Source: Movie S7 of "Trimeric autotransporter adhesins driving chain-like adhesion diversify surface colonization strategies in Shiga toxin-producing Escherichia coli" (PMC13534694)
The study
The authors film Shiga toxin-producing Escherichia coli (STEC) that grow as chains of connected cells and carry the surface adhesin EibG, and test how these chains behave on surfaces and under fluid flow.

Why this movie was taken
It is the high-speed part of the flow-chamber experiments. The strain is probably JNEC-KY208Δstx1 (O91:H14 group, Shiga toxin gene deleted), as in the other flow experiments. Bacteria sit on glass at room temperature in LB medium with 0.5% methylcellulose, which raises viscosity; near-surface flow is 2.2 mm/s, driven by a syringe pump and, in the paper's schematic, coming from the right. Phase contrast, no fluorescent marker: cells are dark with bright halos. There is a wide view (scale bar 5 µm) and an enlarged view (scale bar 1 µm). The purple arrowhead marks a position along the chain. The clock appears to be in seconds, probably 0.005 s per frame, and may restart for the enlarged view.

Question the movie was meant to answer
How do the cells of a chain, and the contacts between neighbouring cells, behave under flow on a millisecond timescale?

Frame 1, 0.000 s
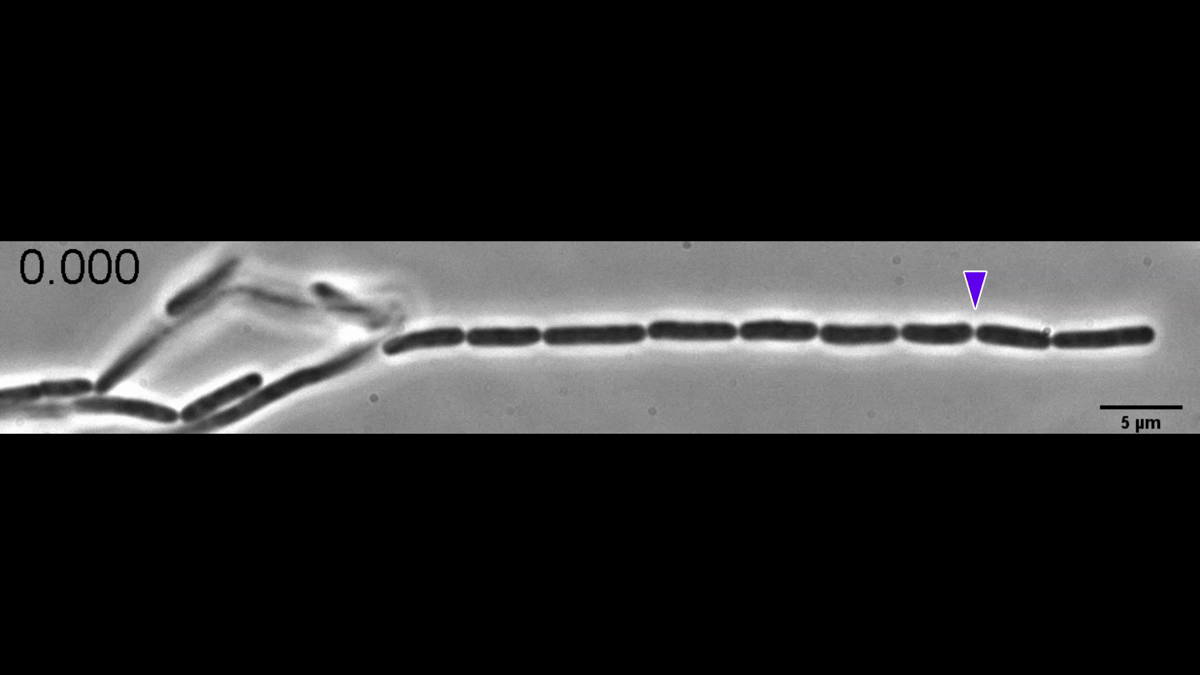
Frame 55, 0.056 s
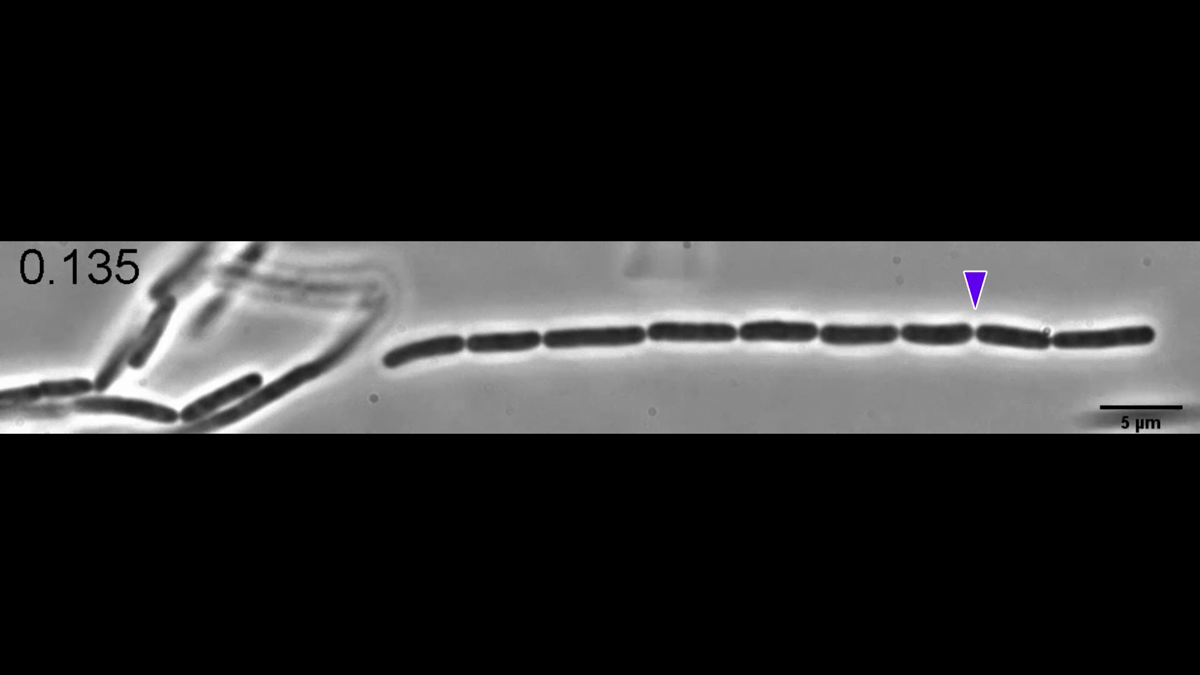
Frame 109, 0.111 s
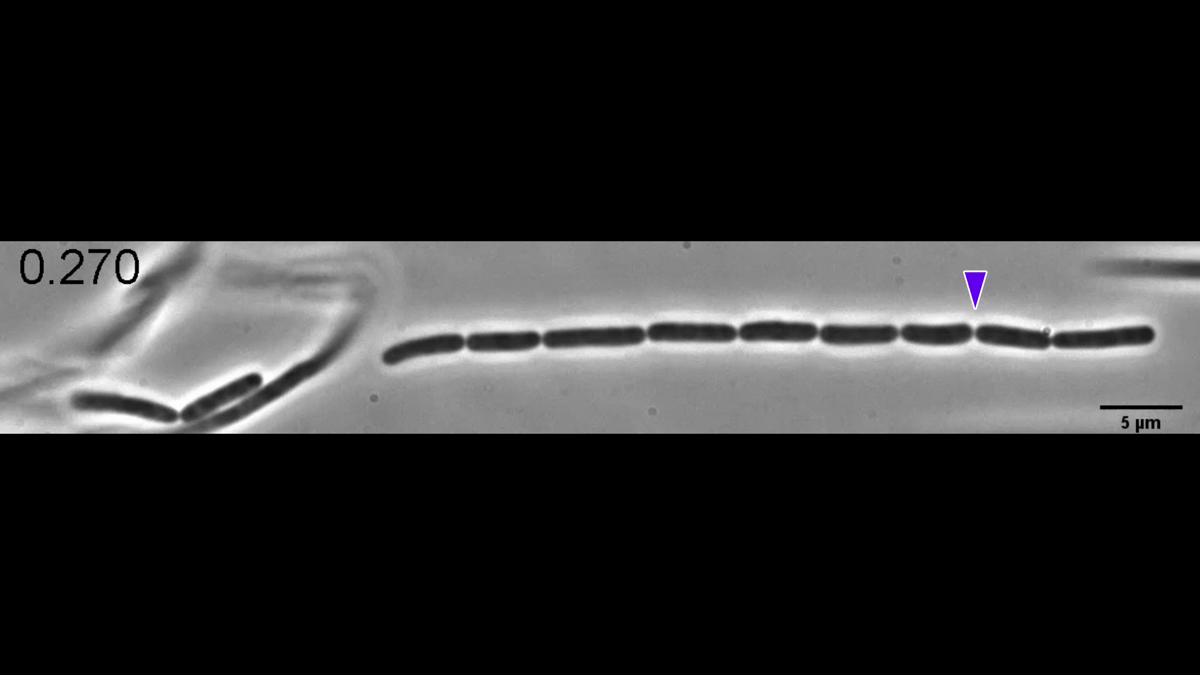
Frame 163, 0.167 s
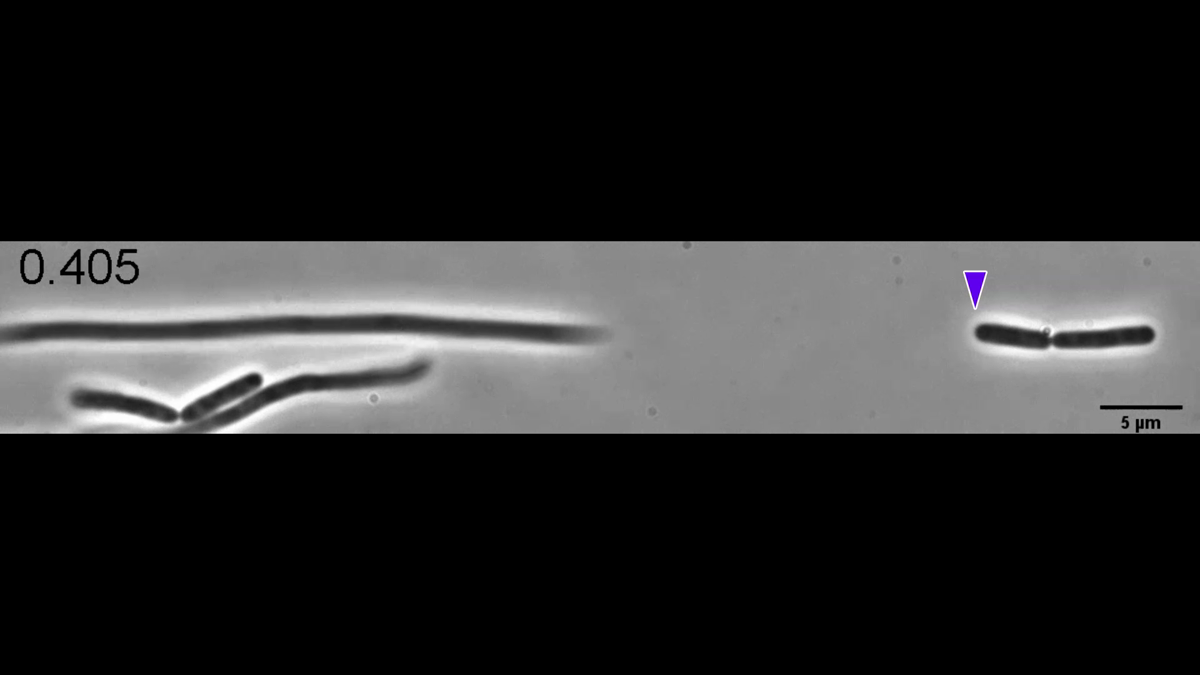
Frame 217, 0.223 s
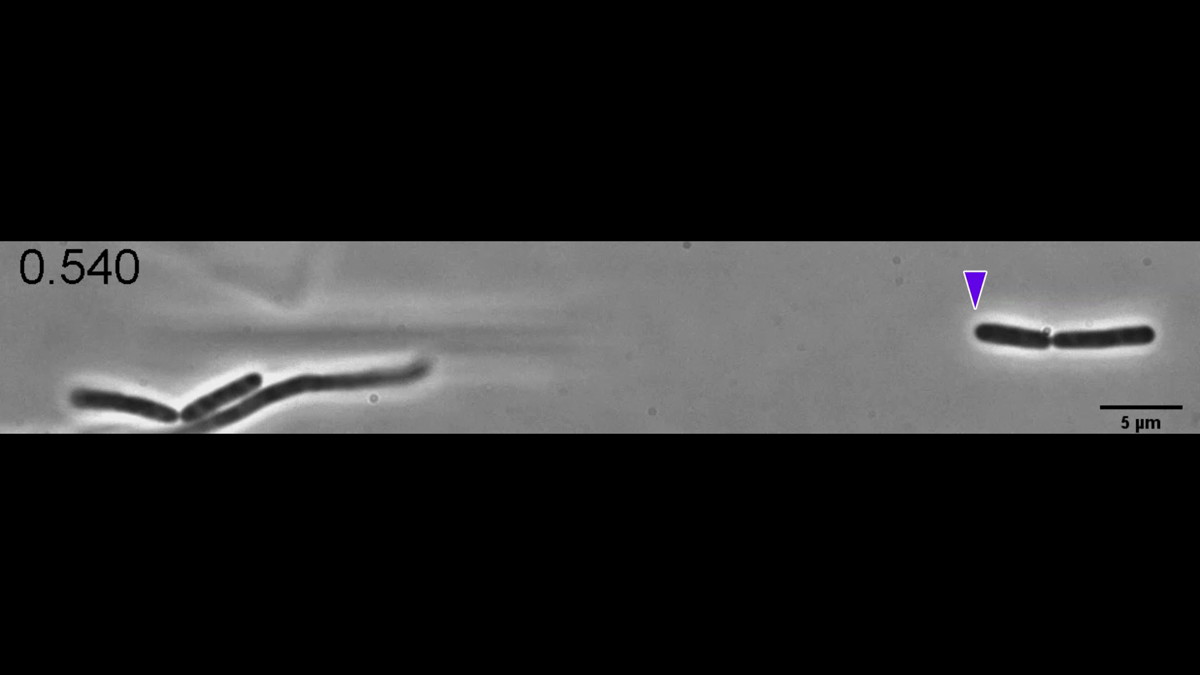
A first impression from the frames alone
Failures cluster in time, as if one break disturbs the next chain. Seen: after more than 0.2 s with no parting visible in progress, part of the tangle creeps and leaves at 0.270 s, the loop parts at 0.280 s, its remaining arm springs upstream onto the file's end cell at 0.285-0.290 s, and that cell swings about 1.8 µm until about 0.355 s. The seven-cell slide begins near 0.350 s and the joint parts at 0.380 s. Inference: the push may have bent the downstream cells off weak glass contacts, so that drag was passed joint by joint to the anchored pair. Failure could then spread between neighbouring chains through elastic recoil. Timing suggests this but does not prove it: the bend faded before reaching the joint that broke, and drag alone could explain the delay.

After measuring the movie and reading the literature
A break beside a chain, then the chain breaks
In one high-speed clip, a tangle of bacteria broke loose and a neighbouring chain snapped 0.1 seconds later, after a very slight speeding-up of its downstream creep; this single case cannot show whether the first break caused the second.

The claim that one break disturbs the next chain rests on one file in one movie. The decisive tests (many fast fields with matched controls, a flow map, a controlled nudge) were not possible. The only coarse test, whether nearby losses follow one another in Movies S4 and S6, was negative in 2 of 2, though too slow to exclude a 0.1-s cascade.

Seen: a nine-cell file of chain-forming E. coli trails downstream from two firmly held cells, with its free end beside a tangle. The tangle leaves at 0.270-0.275 s, its loop parts at 0.280 s, and the remaining arm overlaps the file's tip at 0.285-0.290 s. The free end swings 1.6 µm, and at 0.380 s seven cells are lost at the joint beside the anchored pair. The first reader's sequence is correct.

Two details change its meaning. The swing is not a passing kick: it relaxes to a new position with a time constant of 21-28 ms while the arm recedes at the same rate, so after 0.295 s no lateral contact is visible. And the downstream cells do not look glued to glass: jitter falls smoothly toward the anchor, and several cells were drifting sideways before any impact. That leaves little for a push to peel off.

Six of six joints downstream of the failing one run away together from 0.355-0.360 s and keep their spacing, so all opening is at one joint. The swing is then about 95% over. This simultaneous start is half of the reader's own refutation. Before it, four averaged joints show a weak slide, 480 against about 70 nm/s, with a change point at 0.305-0.315 s. It is the only evidence beyond timing for a link, and it is soft: 15-30 nm in all, an immobile control joint shows slopes up to 235 nm/s in an earlier window, and a second tracking method does not see it in the cell next to the break before 0.345 s.

Untested: cause and mechanism. Coincidence (45%), release contributing by lost shelter or contact (30%) and a shared flow change (25%) all remain; streak speeds show no jump but are sparse.

The paper reports the gradual-then-sudden opening of this joint; its text and legends, as searched, do not mention the neighbour. I could not view Fig. 3F. Creep, acceleration and local failure under steady flow are known for bacterial streamers (PMC4997318). Left as new is one recorded order of events: a lead, not a finding about chains in general.

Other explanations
1. Independent drag-driven failure, coincident in time (45%). For: losses are frequent under strong flow in S4 and S6 and concentrated after onset; the field was already rearranging at t=0; no lagged clustering. Against: slope change near 0.31 s.
2. Common cause: a flow rise or fluctuation freed the tangle and loaded the file (25%). For: two failures within 0.1 s. Against: no jump in streak speeds, poorly constrained.
3. Tangle's release contributes (30% in all): lost hydrodynamic shelter (for: the free end keeps its new position while the arm recedes; against: the tangle lay downstream, no flow map) or arm contact (for: overlap at 0.285-0.290 s; against: tip had moved only 55 nm at 0.290, no visible lateral contact later; depth unknown).
Separate from these, measurement artefact: under 5% for the swing and main slide; about 25% for the early slide, where tilt of bent cells and noise matter.

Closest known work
PMC13534694 (source, opened, passages): same break, gradual then sudden opening; says nothing found on a neighbour.
PMC4997318 (opened, passages; nearest outside paper): bacterial streamers in steady creeping flow show quiescence, creep, acceleration and localised failure, with recoil when flow is stopped. Same: accelerating local failure under steady flow. Differs: matrix streamers, much slower, no passing of failure between neighbours in the passages read.
PMC12511318 (opened, searched for flow and rupture terms): EibG/EibD chain formation; no rupture under flow found.
Not opened, abstracts only: PMC4999543 (millisecond daughter-cell separation, not flow-driven), PMC5974025 (adhesin clumps in flow).
Left as new: only the one recorded order of events, neighbour's release, re-alignment of the free end, then break. Searches found no report of one bacterial chain's break setting off another.

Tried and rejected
Per-joint onset order: 5-sd thresholds give 0.325-0.355 s, without clean order; joint 8 never. Whole-cell registration suggests a free-end-first gradient, but bending can bias it and joint tracking shows little gradient. First tracking used the wrong rows and was discarded. Left-tip x was unusable because objects crossed it; tip y was also disturbed at 0.195-0.21 s. Enlarged-view edges are quantised by about 8-px blocks, so cannot test a 20-nm slide. Space-time tests: 0 of 2 movies with lag-1 excess at any short distance; one bin in S6 (20-30 µm, lag 2) gave p=0.010 and is gone (p=0.147) in the later window, expected among many bins. Same-frame excess below 15 µm (2 of 2 movies) is mostly what several fragments of one chain would give, but the detector cannot tell these from two neighbouring chains.

